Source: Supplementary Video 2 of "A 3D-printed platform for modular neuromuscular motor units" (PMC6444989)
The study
The authors build two-layer tissue rings in 3D-printed hydrogel molds. Layer 1 is mouse C2C12 skeletal muscle in fibrin/Matrigel, differentiated in the mold. On day 3, layer 2 is added around it: the same cell–gel mix plus embryoid bodies (EBs, spherical cell aggregates) containing motor neurons made from Hb9-GFP mouse embryonic stem cells.

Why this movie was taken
To record the muscle of layer 1 early in co-culture, with no glutamate or other stimulus described. Greyscale transmitted-light view (the matching figure is called phase contrast); no fluorescent marker is shown. Two clips follow one another, labelled "Hour 2" and "Hour 24" after adding layer 2, with different fields and magnifications. A clock at upper right, apparently min:s, reads 00:00 in the first frame and 00:13 in the last; it probably restarts for the second clip, but this is not stated. The paper gives video capture as 5–10 frames per second. Scale bars 0.5 mm. The frames do not label the layers or EBs.

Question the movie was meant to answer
Does the muscle in layer 1 move without applied stimulation at each of the two times, and if so, where and with what rhythm and size?

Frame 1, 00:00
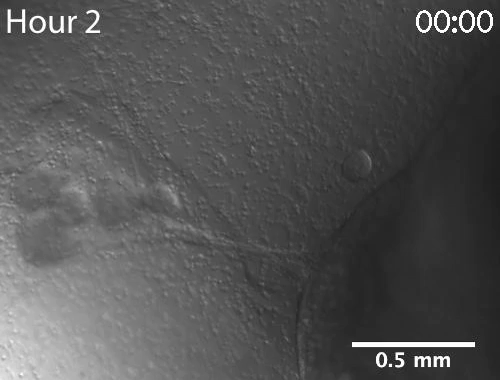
This engineered motor unit pairs skeletal muscle with motor neurons. In layer 1, C2C12 myoblasts fuse into multinucleated myotubes while cell traction compacts the fibrin/Matrigel into a dense band. An action potential in a myotube releases calcium from the sarcoplasmic reticulum, sarcomeres shorten, and the pull passes through the matrix to neighbouring tissue. Layer 2 brings fresh myoblasts and embryoid bodies whose motor neurons could eventually extend axons and release acetylcholine onto the muscle.

Two hours after layering, the two tissues seem to be at very different stages. The dense, light-blocking mass with a sharp curved margin is probably compacted layer 1. The translucent gel beside it, full of small, mostly rounded, scattered cells, looks like newly cast layer 2 before spreading and compaction. The dark rounded bodies, about 0.2 mm across, are probably embryoid bodies. A fibrous strand runs from near them to the dense margin; it could be gel or early tissue, and nothing identifies it as axons.

The test is whether layer 1 moves unprompted. Two hours is probably too short for new functional synapses, so twitching now would most simply reflect the myotubes' own excitability. One frame cannot show whether they are contracting.

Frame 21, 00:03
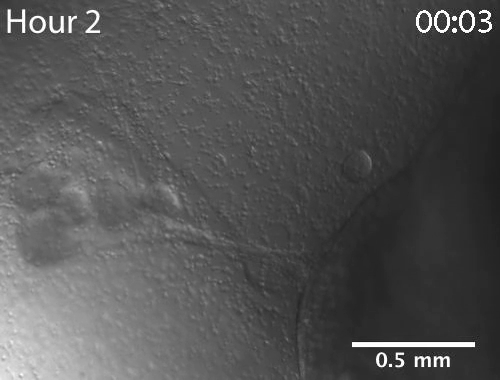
Layer 1 is already twitching rhythmically, with no stimulus described. Between 00:00 and 00:03 its lower margin is pulled away from layer 2, into the dense tissue, five times, about once every 0.7 s. The largest strokes reach roughly 10 µm. Each pull arrives within one or two frames and springs back within the next two, the speed expected when myotubes fire, shorten and then relax as calcium returns to the sarcoplasmic reticulum. Cell traction would be far too slow.

Layer 2 is carried along passively. The gel and the strand near the margin follow each twitch by about 5–8 µm, while the probable embryoid bodies, about a millimetre away, move only 2–3 µm in the same rhythm. That decay with distance fits a soft gel tugged from the muscle side and argues against stage movement. It also shows that the new gel is mechanically coupled to layer 1 within two hours of casting.

Many myotubes, or a few strong ones, must fire nearly together to move the margin. Their own excitability is the likeliest drive this early.

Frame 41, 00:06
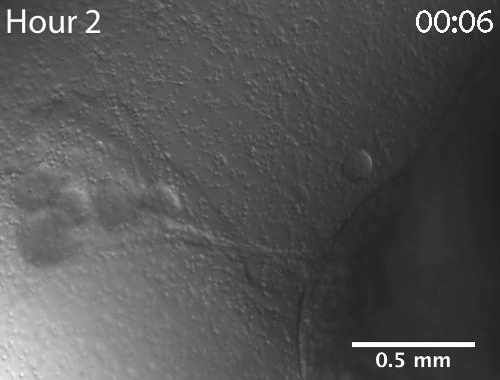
Layer 1 keeps the same beat, with five more twitches between 00:03 and 00:06, again about 0.7 s apart. The margin returns to the same resting place after each one, so the muscle relaxes fully between beats and shows no sign of fusing into a sustained contraction. The strokes read as 6–10 µm, but at about six frames per second such brief peaks are often caught off their maximum, so this spread need not mean that the force varies.

The movement runs into the dense tissue at the lower margin and turns along the curved margin farther up. The shortening myotubes therefore probably lie deeper inside layer 1 or farther along it, pulling this edge toward them. The strand stretches and recoils along with the gel around it, rather than moving on its own.

Such steady timing suggests one pacemaking group of myotubes, joined to its neighbours electrically or mechanically, rather than many cells firing at random. The movie does not show which cells those are. Rhythmic spontaneous contraction has been reported in other C2C12 strips grown with motor neurons (PMC7064368).

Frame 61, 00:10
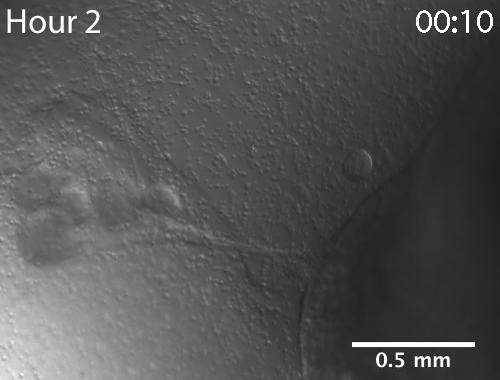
Layer 1 continues to twitch without a pause, with five more beats between 00:06 and 00:10, the last of them at its peak as this interval closes. The lower margin then stands about 9 µm inside its resting position, and the probable embryoid bodies are displaced by about 2 µm in the same cycle. The inward pull at 00:10 is thus one stroke of a running rhythm rather than an isolated shift.

Ten seconds of unchanged spacing and similar stroke size mean that the myotubes recover between beats, reload their calcium stores and show no obvious fatigue on this time scale. The rounded cells of layer 2 show no visible spreading, as expected over seconds, so they add little active pull. Their small movements follow the muscle's beat.

Silent or active motor neurons would look alike here. In a similar culture of C2C12 muscle with stem-cell motor neurons, muscle answered nerve stimulation only from about day 4–5 (PMC7064368), so beating at two hours is best explained by the muscle itself.

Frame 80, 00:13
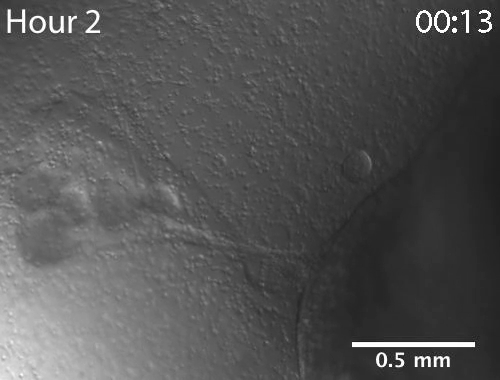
Layer 1 relaxes from the 00:10 stroke and twitches four more times before 00:13, ending near rest. Over the whole two-hour clip the muscle makes 19 beats in about 13 s, or roughly 1.4 per second, and the spacing fits a single period of about 0.7 s with no missed beats.

Each twitch is short, lasting about a quarter of a second at half height, and is followed by a rest. That pattern fits separate action potentials, each releasing and then clearing one pulse of calcium. The margin, the strand and the nearby gel move together without measurable delay, as expected if one active region pulls a passive, attached gel. The baseline does not creep, so the beating leaves no lasting change in shape over these seconds.

This is a clear yes for spontaneous movement at two hours. It supports mature, excitable myotubes in the dense tissue that is probably layer 1. Motor neuron drive has not been excluded, but new working synapses at two hours would be unusually fast.

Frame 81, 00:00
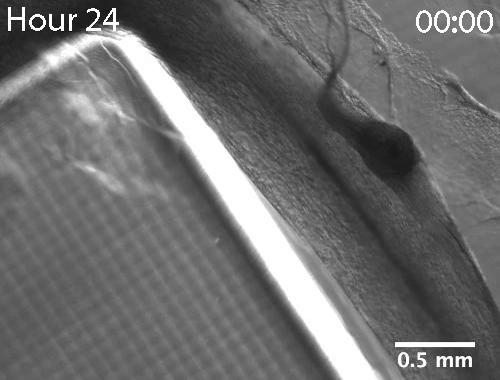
By 24 hours, the engineered tissue is a dense band about 0.8 mm wide, pulled around the corner of what is probably the hydrogel mold's post. This is a different field and the clock has restarted, so the change reflects a day of remodelling only by inference. Cells that spread and pull on fibrin normally compact it, and a fixed post turns that pull into tension along the ring. The fine grain running parallel to the wall fits cells, and perhaps myotubes, aligned with that tension.

A dark line splits the band about halfway; it may be the seam between layer 1, nearer the post, and compacted layer 2. The dark body on the outer edge, about 0.35 mm across with a tapering tail, could be an embryoid body or a fused cluster, with loose strands beyond it. Nothing identifies the tail as axons.

Alignment would let individual twitches add along the ring, but this single frame cannot show contraction.

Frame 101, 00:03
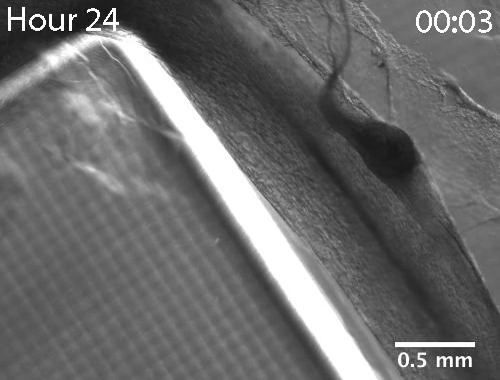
The tissue band at 24 hours is twitching spontaneously. It makes one complete contraction peaking just after 00:01, recoils within about half a second, rests, and is starting another at 00:03. In the first beat the band beside the wall slides about 12 µm along the straight side of the post, away from the corner. The dark body and its neck follow by about 8–10 µm, also edging toward the post, and the loose outer strands are drawn about 12 µm toward it. The post itself hardly moves, which rules out stage drift.

This is what shortening in a tensioned ring should do: it pulls tissue along the band and squeezes it inward. The body keeps its outline, so it is more likely a passive load than the source of force.

The outer strands and the neck are displaced first, and the inner band peaks about one frame (0.2 s) later. At 00:03 the strands are already near full displacement while the inner band has barely begun. The twitch is therefore not simply one block shortening at once. Both sides of the dark line move, so movement alone cannot assign the force to layer 1.

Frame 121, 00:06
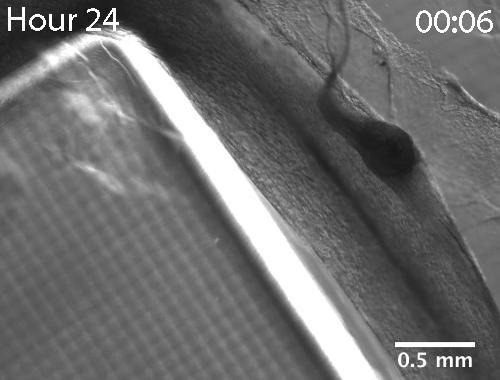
The tissue band at 24 hours completes the twitch that was beginning at 00:03, rests, and fires again between 00:05 and 00:06. The peaks at the inner band come about 2.2 s apart, the same as the spacing from the earlier beat just after 00:01, so three beats now describe a slow, regular rhythm. Both strokes are nearly identical, about 11–12 µm beside the wall, and the tissue is back at rest by 00:06.

Shortening again carries the band along the post and draws the body and the loose outer strands inward, and recoil carries them back. Such fast return suits muscle: calcium is pumped back into the sarcoplasmic reticulum, the myotubes relax, and the stretched matrix restores the band. Cell traction would act over minutes to hours.

The outer strands lead the inner band once more, so the order is a repeatable property of each twitch. Probably a separate group of fibres in or beyond the outer tissue shortens first, or slack is taken up there before the denser band moves. The same starting group seems to set off every beat, but the movie cannot tell intrinsic pacing from motor neuron drive.

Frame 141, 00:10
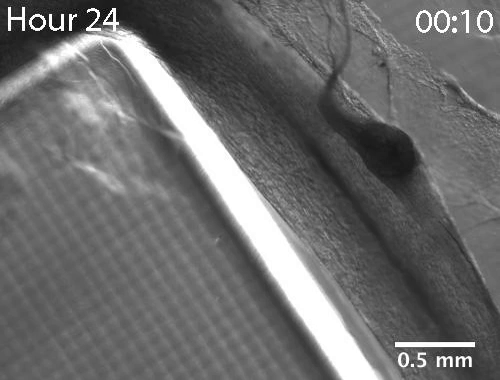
The tissue band at 24 hours keeps its rhythm rather than going quiet. It makes a full twitch just before 00:08 and is at the peak of the next as this interval ends at 00:10. Both come on the same spacing of about 2.2 s, and both move the inner band about 11 µm along the post, with the outer strands again pulled toward it first.

Between these beats the tissue rests for more than a second without detectable movement. The long rest is therefore part of the cycle, not a pause in firing. Equal strokes at equal intervals suggest that the same myotubes are recruited each time and that they refill their calcium stores completely between beats. The band returns to nearly the same resting position, so it shows no sign of sustained contracture; cell traction and matrix elasticity probably set that baseline.

A regular slow beat fits a pacemaking group of immature myotubes. Regular bursts from motor neurons could look the same, although in a comparable C2C12 co-culture nerve-evoked contraction appeared only around day 4–5 (PMC7064368).

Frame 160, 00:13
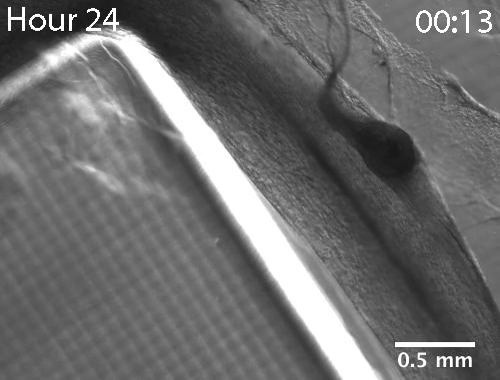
The tissue band at 24 hours relaxes from the 00:10 twitch, rests, and beats once more at 00:12 before ending at rest by 00:13. In all it contracts six times in about 13 s, every 2.1–2.2 s, or close to 0.5 per second. The inner band moves about 11–12 µm along the post each time, and the outer strands move a similar distance toward it and lead by a fraction of a frame to one frame.

The rhythm is thus slow but regular. Strokes of only a little over 1% of the band's width suggest that some myotubes shorten together while the rest of the band and the post resist them, or that the strongest shortening lies outside this field and this stretch is being pulled.

Compared with the tissue at two hours, this field beats about three times more slowly, with strokes of similar size. Different fields, and perhaps different rings, prevent reading that as a change over the day. Both sides of the dark line move, so the force cannot be assigned to layer 1 from movement alone, and without a nerve block or an EB-free control neural drive remains untested.

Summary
Layer 1 muscle contracts when myotube action potentials release calcium from the sarcoplasmic reticulum. Sarcomeres then shorten and pull on the surrounding fibrin, while calcium reuptake and matrix elasticity restore the resting position. At 2 hours, a dense mass, probably compacted layer 1, borders translucent gel with rounded cells and probable embryoid bodies. It twitches throughout the clip: its lower margin is drawn inward up to 10 µm about every 0.7 s and springs back each time. The soft gel of layer 2 is tugged along, less and less with distance.

At 24 hours, in another field, a dense, grainy band about 0.8 mm wide runs along the probable mold post. Cell traction presumably compacted it over the day, though the movie does not show this happening. It twitches six times, every 2.1–2.2 s, sliding about 11–12 µm along the post while the outer tissue is pulled inward, and rests for over a second between beats. The nearly still post argues against drift, and the fast recoil fits myotubes firing together. Neural input is possible but not demonstrated.

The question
Yes, at both times. At 2 hours, tissue that is probably layer 1 beats 19 times in about 13 s, close to 1.4 per second, by up to about 10 µm at its lower margin. The neighbouring gel follows by 5–8 µm and the probable embryoid bodies by 2–3 µm. The spacing is steady, with no missed beats.

At 24 hours the band beats six times in the same time, close to 0.5 per second. Strokes are about 11–12 µm, a little over 1% of the band's width, and again regular. The rates assume that the clock shows real time. The authors' legend credits mature muscle fibres in layer 1; the 2-hour movement, centred on the dense tissue, fits that, but at 24 hours both halves of the band move and the layers are unlabelled. Different fields prevent saying that the rhythm slowed over the day. In a similar C2C12 and motor neuron culture, nerve-evoked contraction began only around day 4–5 (PMC7064368), so intrinsic muscle pacing is likelier, though untested here.

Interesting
First, the outer strands and the neck of the dark body move before the inner band in all six beats at 24 hours, by about 0.1–0.2 s. Contraction may start in or beyond the outer tissue, or loose tissue may simply respond before the dense band. Confidence is high in the order but low in the cause, since the lead is at most about one frame. Faster imaging with calcium reporters in each layer would locate the starting point.

Second, a strand about 0.5 mm long already links the probable embryoid bodies to the dense margin at 2 hours. Axons typically grow tens of micrometres per hour, so new axonal growth is unlikely; fibrin or older tissue is more plausible. During each twitch the strand moves like the gel around it, so it is not obviously a stiff tether. I am fairly confident of that reasoning, but not of the strand's identity. Hb9-GFP, tubulin and fibrin staining would test it.

Third, a dark line persists within the 24-hour band, possibly where the layers meet. Tissue on its two sides moves together by similar amounts along the post, with no visible slip, so if it is the seam the bond carries the twitch well. It could also be a fold. Labelling each layer's cells differently, then sectioning, would tell which.

